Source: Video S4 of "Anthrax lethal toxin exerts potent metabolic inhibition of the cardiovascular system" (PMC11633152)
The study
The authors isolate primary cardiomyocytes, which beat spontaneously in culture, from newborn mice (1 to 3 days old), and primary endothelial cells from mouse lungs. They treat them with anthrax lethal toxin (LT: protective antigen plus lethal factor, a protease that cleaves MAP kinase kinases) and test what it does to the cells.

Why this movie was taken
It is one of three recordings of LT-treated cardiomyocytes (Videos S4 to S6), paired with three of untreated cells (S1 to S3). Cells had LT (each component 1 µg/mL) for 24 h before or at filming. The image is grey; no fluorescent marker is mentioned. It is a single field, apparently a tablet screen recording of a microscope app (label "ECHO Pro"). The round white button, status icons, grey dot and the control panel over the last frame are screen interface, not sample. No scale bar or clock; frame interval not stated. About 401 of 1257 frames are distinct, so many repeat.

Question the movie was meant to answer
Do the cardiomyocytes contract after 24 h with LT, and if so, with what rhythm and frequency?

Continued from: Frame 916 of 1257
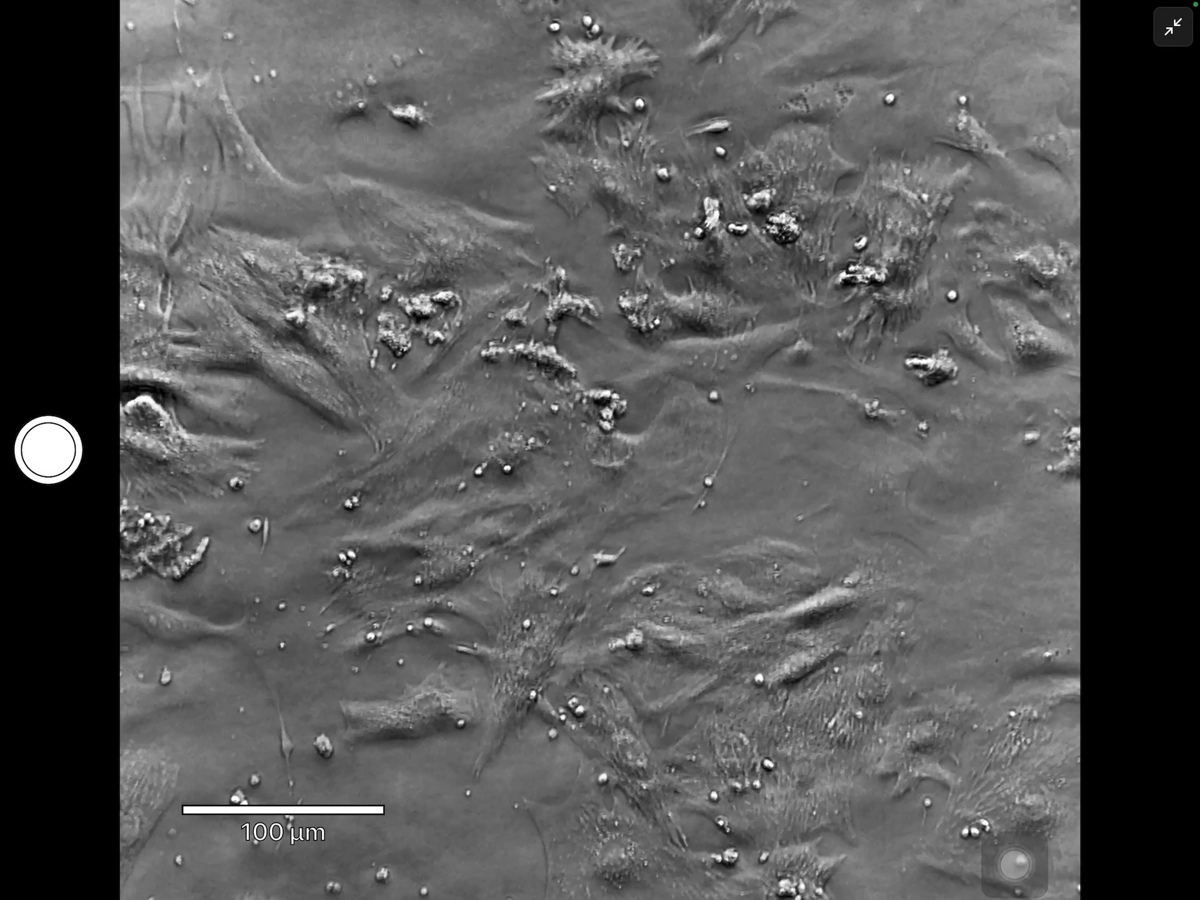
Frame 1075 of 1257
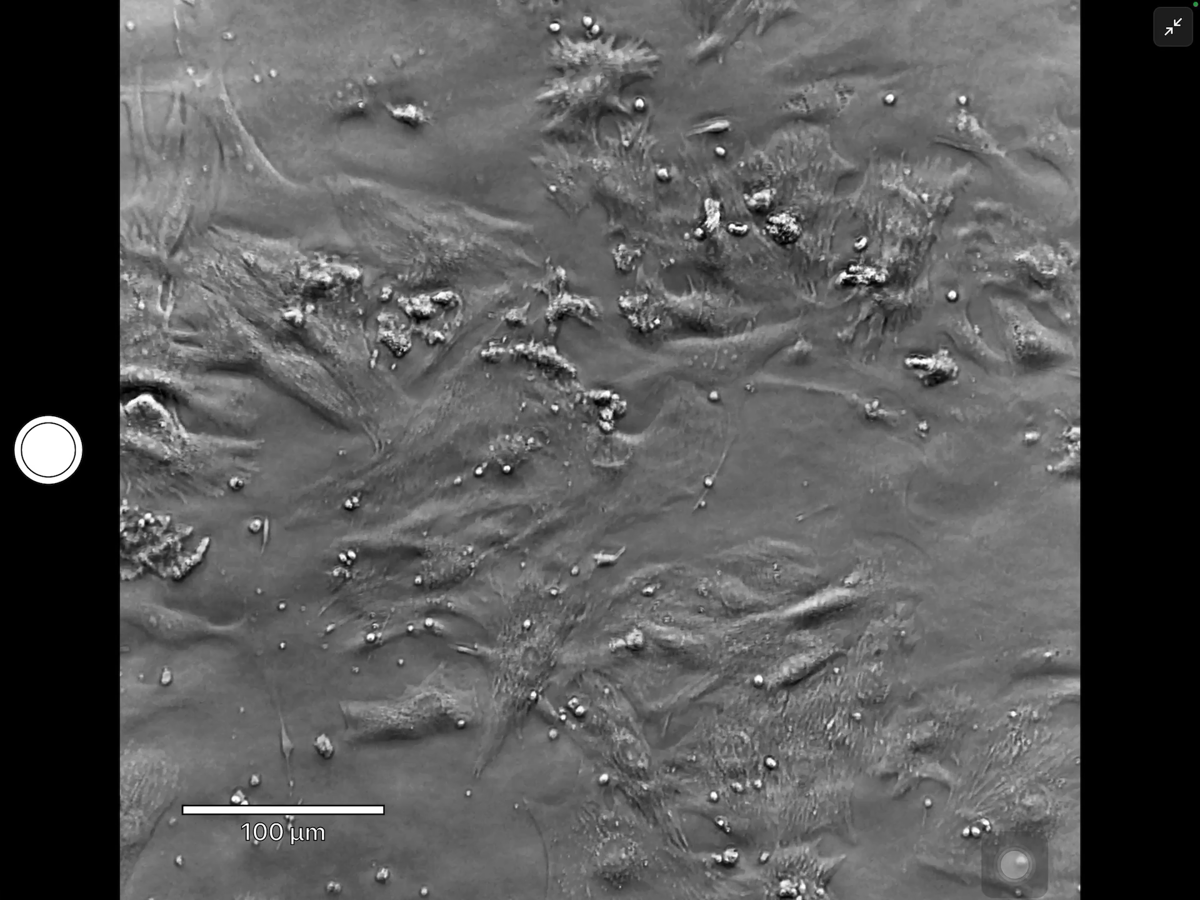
The muscle keeps its steady rhythm, again about 15 coordinated beats at one every 11 frames. Each twitch still lasts about half of the cycle, and widely separated groups stay in step, so excitation, calcium release and coupling show no sign of running down.

The ridged group beside the left-hand clumps now sits more than a micrometre from its resting place for most of the cycle, with peaks near 3 µm. A drift this gradual under constant pacing fits accumulating resting tension, as calcium or crossbridges fail to clear completely between beats, or slow yielding of a softer neighbour. Rigor from ATP loss is unlikely, because rigor would hold the cell short and abolish the cycling, whereas this group still swings by up to 2 µm.

The spiky cell remains irregular and out of step, which shows that healthy rhythm in the coupled network can coexist with disordered activity in a single cell.

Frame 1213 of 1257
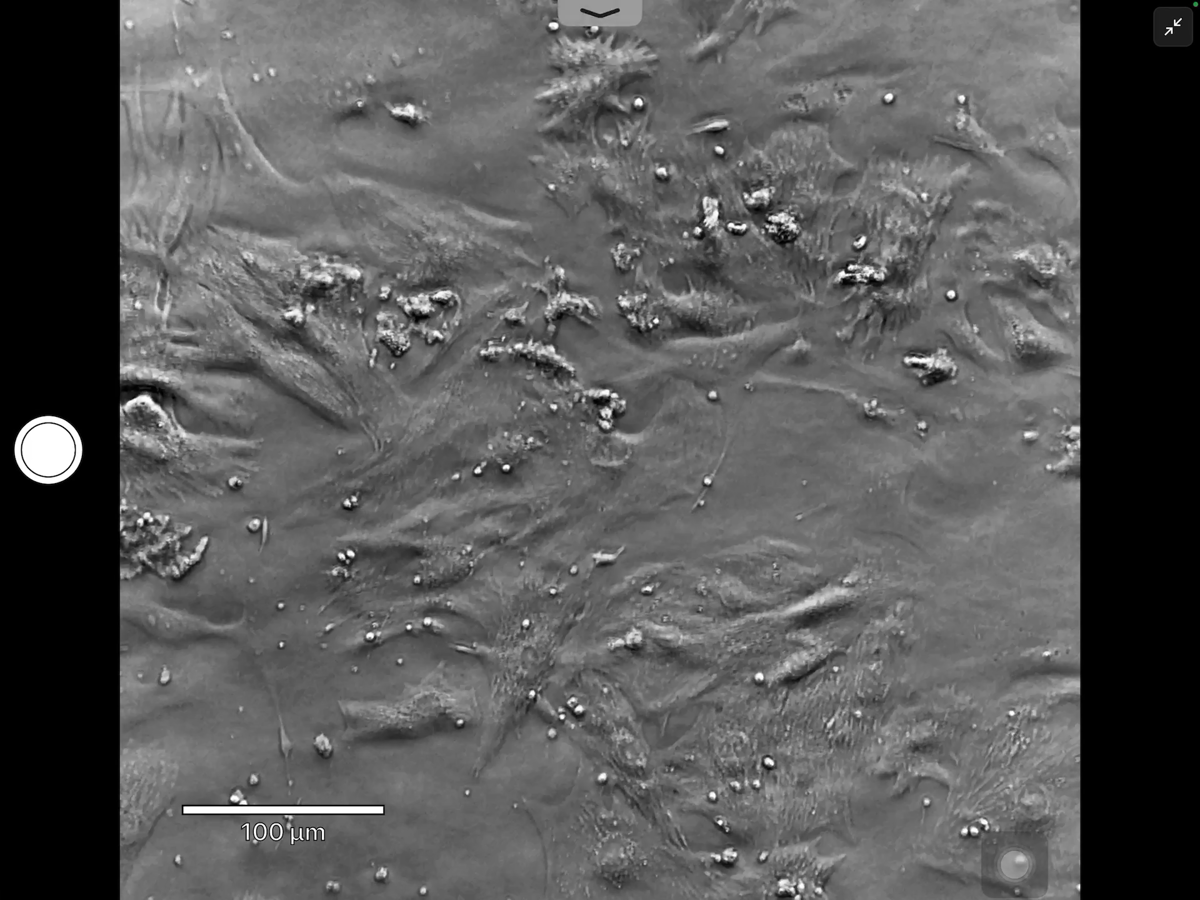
The muscle is still beating together as the clear record ends, with about 11 coordinated contractions at a slower and less even pace: one every 12 frames on average, with a longest gap of about 16 frames near frame 1180 to 1195. The source is firing a little more slowly, and the raised-margin rim now falls back further between beats, as expected if a longer rest gives more time to relax.

The ridged group stays about 1 µm or more from its resting place even at most of its relaxed moments, so the local incomplete relaxation persists. The spiky cell still quivers out of step. In the last frames, cells and loose debris shift together by about 0.7 µm in one direction; this is movement of the view and should not be counted as a beat.

For the question asked, these toxin-treated cells do contract, and by now with a fairly regular rhythm. MAP kinase signalling may not be needed for each beat, so a toxin effect would more likely appear in how reliably beating starts and continues than as abolished contraction.

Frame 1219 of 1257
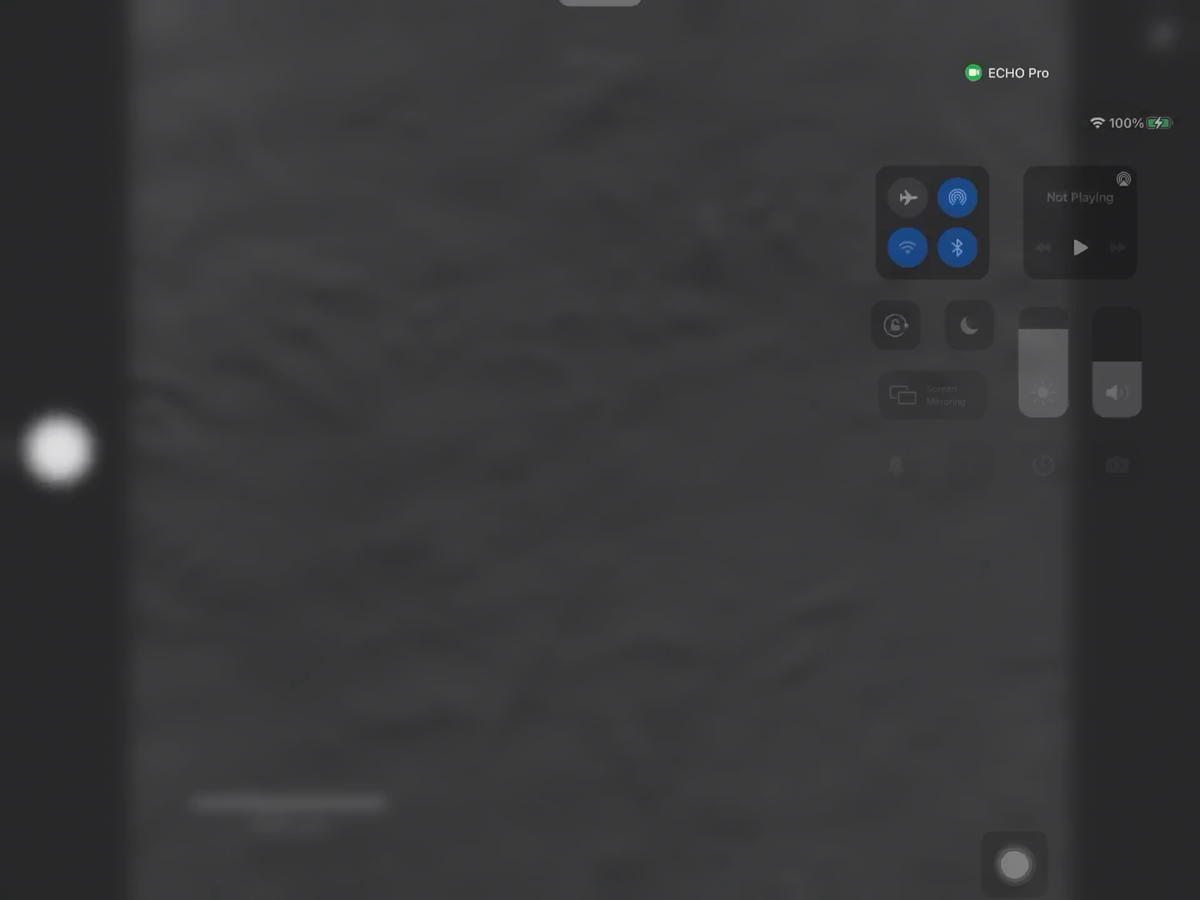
The cells drop out of readable view here as the tablet's control panel blurs and dims the picture, so this interval adds almost nothing about their physiology. While the large clumps, the left-hand ridged group and the raised-margin cell can still be made out, they hold their arrangement, and the blur is too strong for micrometre-scale beats to be followed. The fading says nothing about viability or beating.

The usable record therefore ends with an attached, spread and beating culture. After 24 h of toxin the cardiomyocytes first fired only a few scattered twitches and two coordinated beats, then settled into a sustained rhythm that was still running at the last clear frame. Retained shape and coordinated contraction together show that adhesion, excitability, calcium release and coupling have not failed in the main muscle groups. Whether the early silence is a toxin effect depends on how untreated cultures behave.

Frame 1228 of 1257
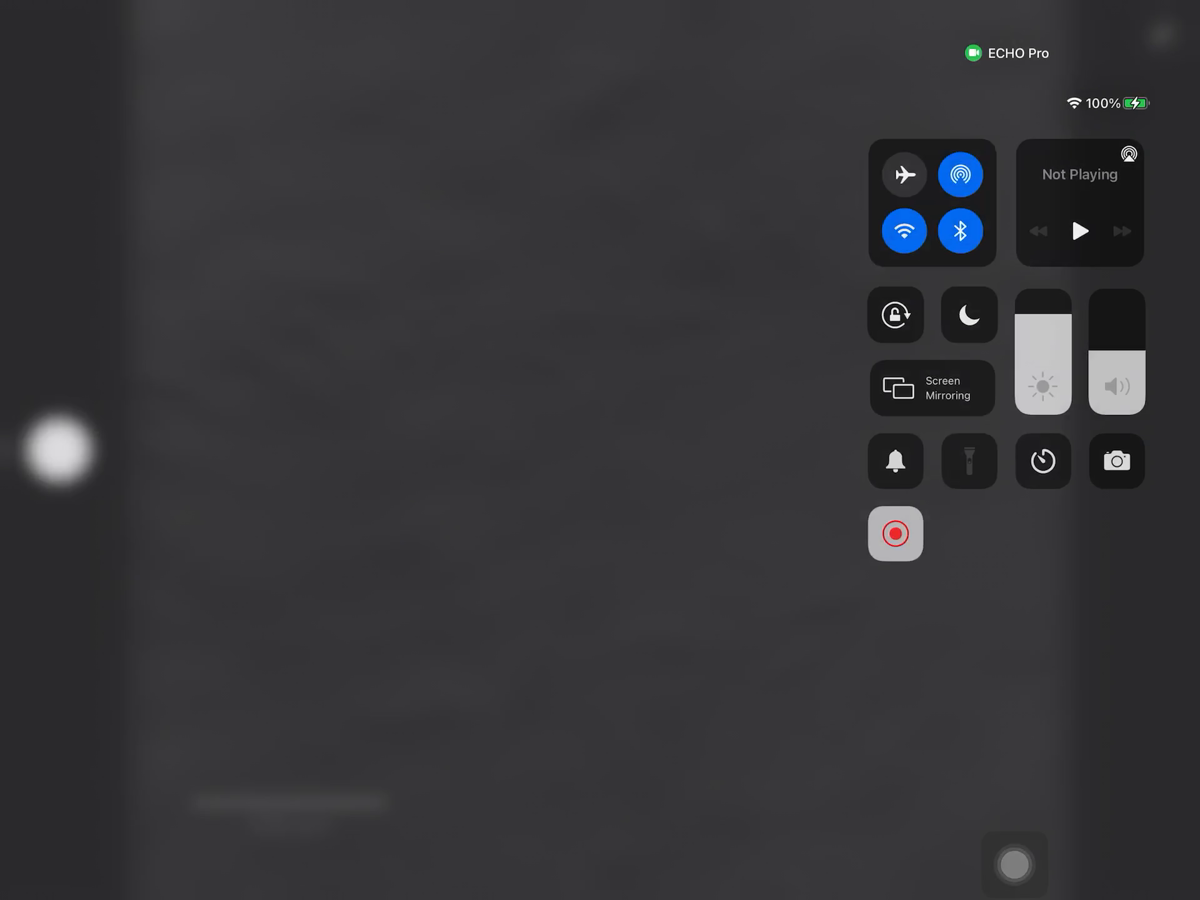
The cells cannot be followed any longer, so this interval adds nothing about beating, survival or toxin action. The last ridged traces of the sheet soften evenly into a dim blur behind the tablet's control panel, while no cell group rounds up or detaches on its own. The muscle was beating at about one contraction every 12 frames just before the view was lost and presumably continues; these frames should be left out of any count, not scored as a pause.

The conclusion rests on the clear stretch, where an attached culture went from rare beats to a sustained, coordinated rhythm after 24 h of toxin. That is a mechanical result: it shows that electrical activity reaches the myofibrils, but it does not show where the pacemaker site lies or how large the calcium signals are.

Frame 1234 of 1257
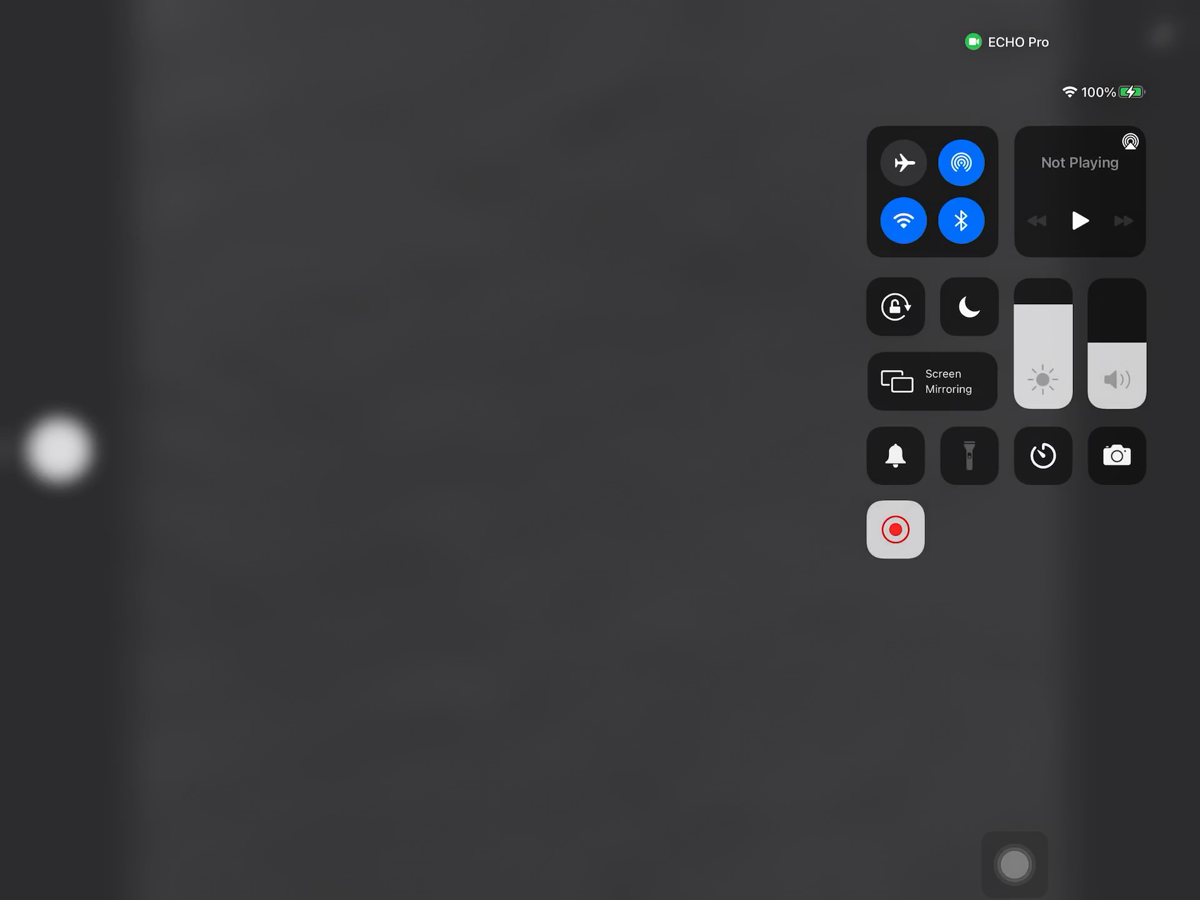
The cells remain hidden behind the tablet's blurred display, so their beating and survival cannot be assessed here. Only faint, shapeless shading is left of the sheet, and the scale bar's disappearance is another app change, so neither reports a response of the muscle. A few more frames would also be too brief for toxin-driven loss of signalling or cell death to progress noticeably.

The answer for this field therefore stays as it was: after 24 h of toxin the muscle contracts, with long early silences and then a steady coordinated rhythm. One caution applies to the rate: because the frame interval is not stated and part of the early record seems to play slowly, intervals in frames are safer than beats per minute.

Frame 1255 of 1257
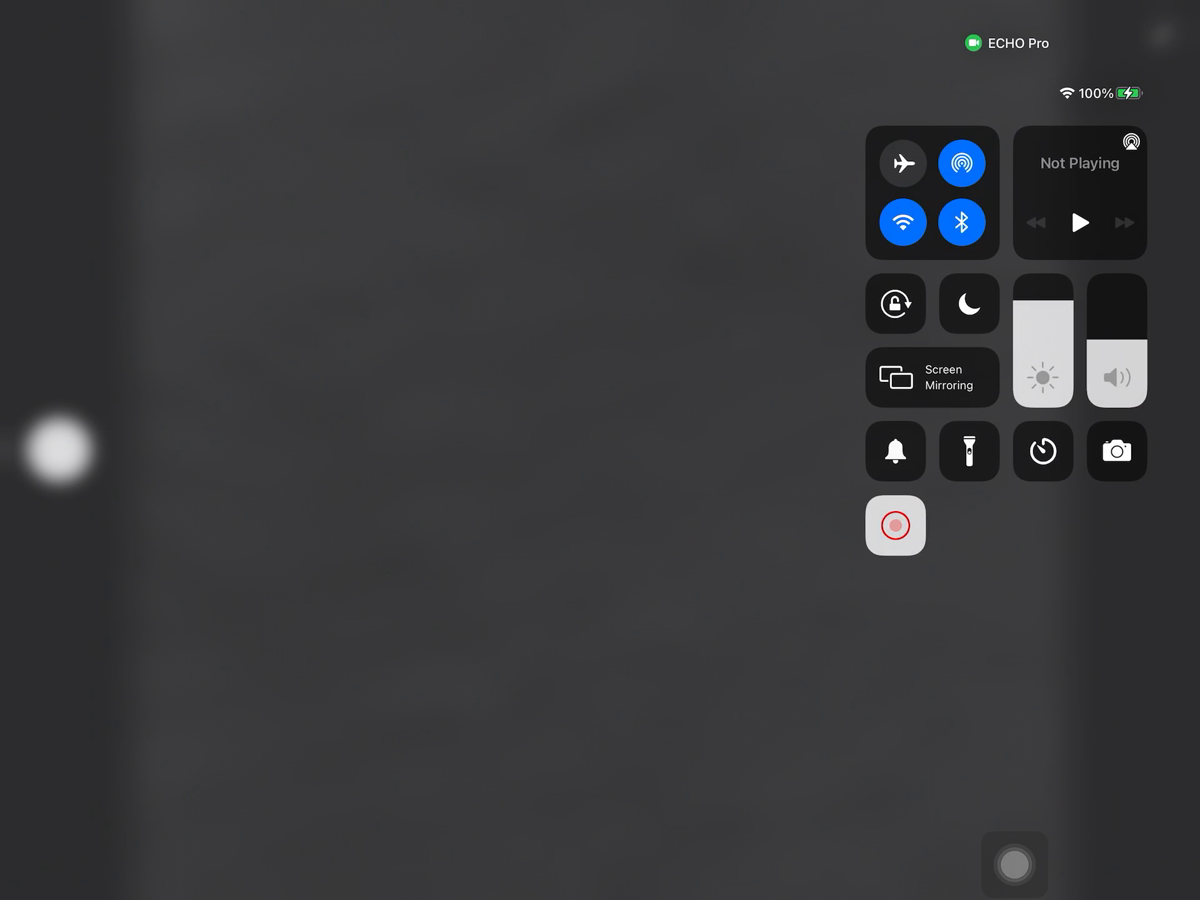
The cells stay hidden to the end of the recording, so their beating and survival cannot be read here. The sheet is reduced to the same faint, shapeless shading behind the tablet's panel, and even a strong twitch of a few micrometres would be lost in that blur.

For this field, the answer rests on the earlier clear stretch: a culture that stays attached and spread after 24 h of toxin, that beats together only twice before about frame 517, and that then contracts about every 11 frames until the view is lost. Excitability, calcium release, force and coupling are all present, while the start of beating is unreliable. If toxin is the cause, it probably acts on pacemaker drive or excitability and not on the contractile machinery, but this movie cannot say which. A toxin effect would be supported if untreated cultures beat from the start and the other treated fields also begin with silence.

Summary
Newborn mouse cardiomyocytes normally pace themselves: membrane depolarisation lets calcium in, the sarcoplasmic reticulum releases more, myofibrils shorten, and gap junctions pass the excitation on. Lethal toxin removes MAP kinase kinase signalling, which is probably not needed for each beat.

The cells are unreadable until about frame 70. From then to about frame 1213 they form a spread, attached culture of ridged and feathered muscle groups among thin flat cells and scattered debris. Until about frame 517 the muscle is mostly silent, with a few twitches confined to single cells or patches and two coordinated beats, near frames 268 and 412. At frame 517 it abruptly begins a sustained run of about 64 beats that lasts until the view is lost. Each beat moves cells by about 0.5 to 3 µm, in step across groups about 0.3 mm apart. On the left, cells relax incompletely between beats; the lower-right group relaxes fully. Wholesale rounding, detachment and contracture did not appear. From about frame 1216 the tablet's panel hides the cells.

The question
Yes, the cardiomyocytes contract after 24 h with LT. The rhythm has two parts: long pauses with only two coordinated beats in about 400 frames, then a fairly regular run with a beat every 10 to 12 frames (mean 10.1 at its fastest, 12.0 with a 16-frame gap near the end). At 30 frames per second this would be about 2.5 to 3 beats per second, but the frame interval is not stated.

The three untreated recordings beat from their first steady frames, every 14 to 17 frames once steady, with no comparable silence. All three treated recordings start nearly silent and begin beating later. The irregularity in this field therefore lies in the pauses. During the run it is faster than the untreated fields, and over the whole clear record it averages about the same rate (6.0 beats per 100 frames, against 5.6 to 6.6), so a lower frequency holds here only for the early part. Part of the early record seems to play at about half speed in the untreated files and probably in this one, so early intervals are less certain. Three fields per group cannot exclude differences in plating, warming or handling.

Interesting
1. Beating starts abruptly at nearly full strength, and the other treated fields also switch on late. This suggests unreliable pacemaking or excitation, not weak contraction. Confidence is moderate for the pattern, low for toxin as its cause; warming or light during filming could contribute. Longer recordings at controlled temperature, with calcium or voltage imaging and electrical pacing during the silent phase, would test it.

2. The raised-margin cell and the ridged group on the left stay displaced by about 1 to 3 µm between beats. After the isolated beats the rim needed tens of frames to settle, so fast beating may leave too little time for calcium removal. Confidence is moderate for incomplete relaxation, low for its cause, since soft neighbours could creep. In other work, 2 h of LT slowed relengthening and calcium decay in adult mouse cardiomyocytes (PMC2954163). Pacing at several rates with calcium imaging would separate these.

3. The spiky, feathered cell above the large clump ripples irregularly, out of step with its beating neighbours, while its tips stay fixed. It is probably a muscle cell with local calcium waves and poor coupling, so its spiky border need not mean it is retracting. Confidence is moderate for the asynchrony, low for the mechanism, because about three recorded frames per ripple barely resolve it. Fast calcium imaging, with troponin and connexin-43 staining, would test it.

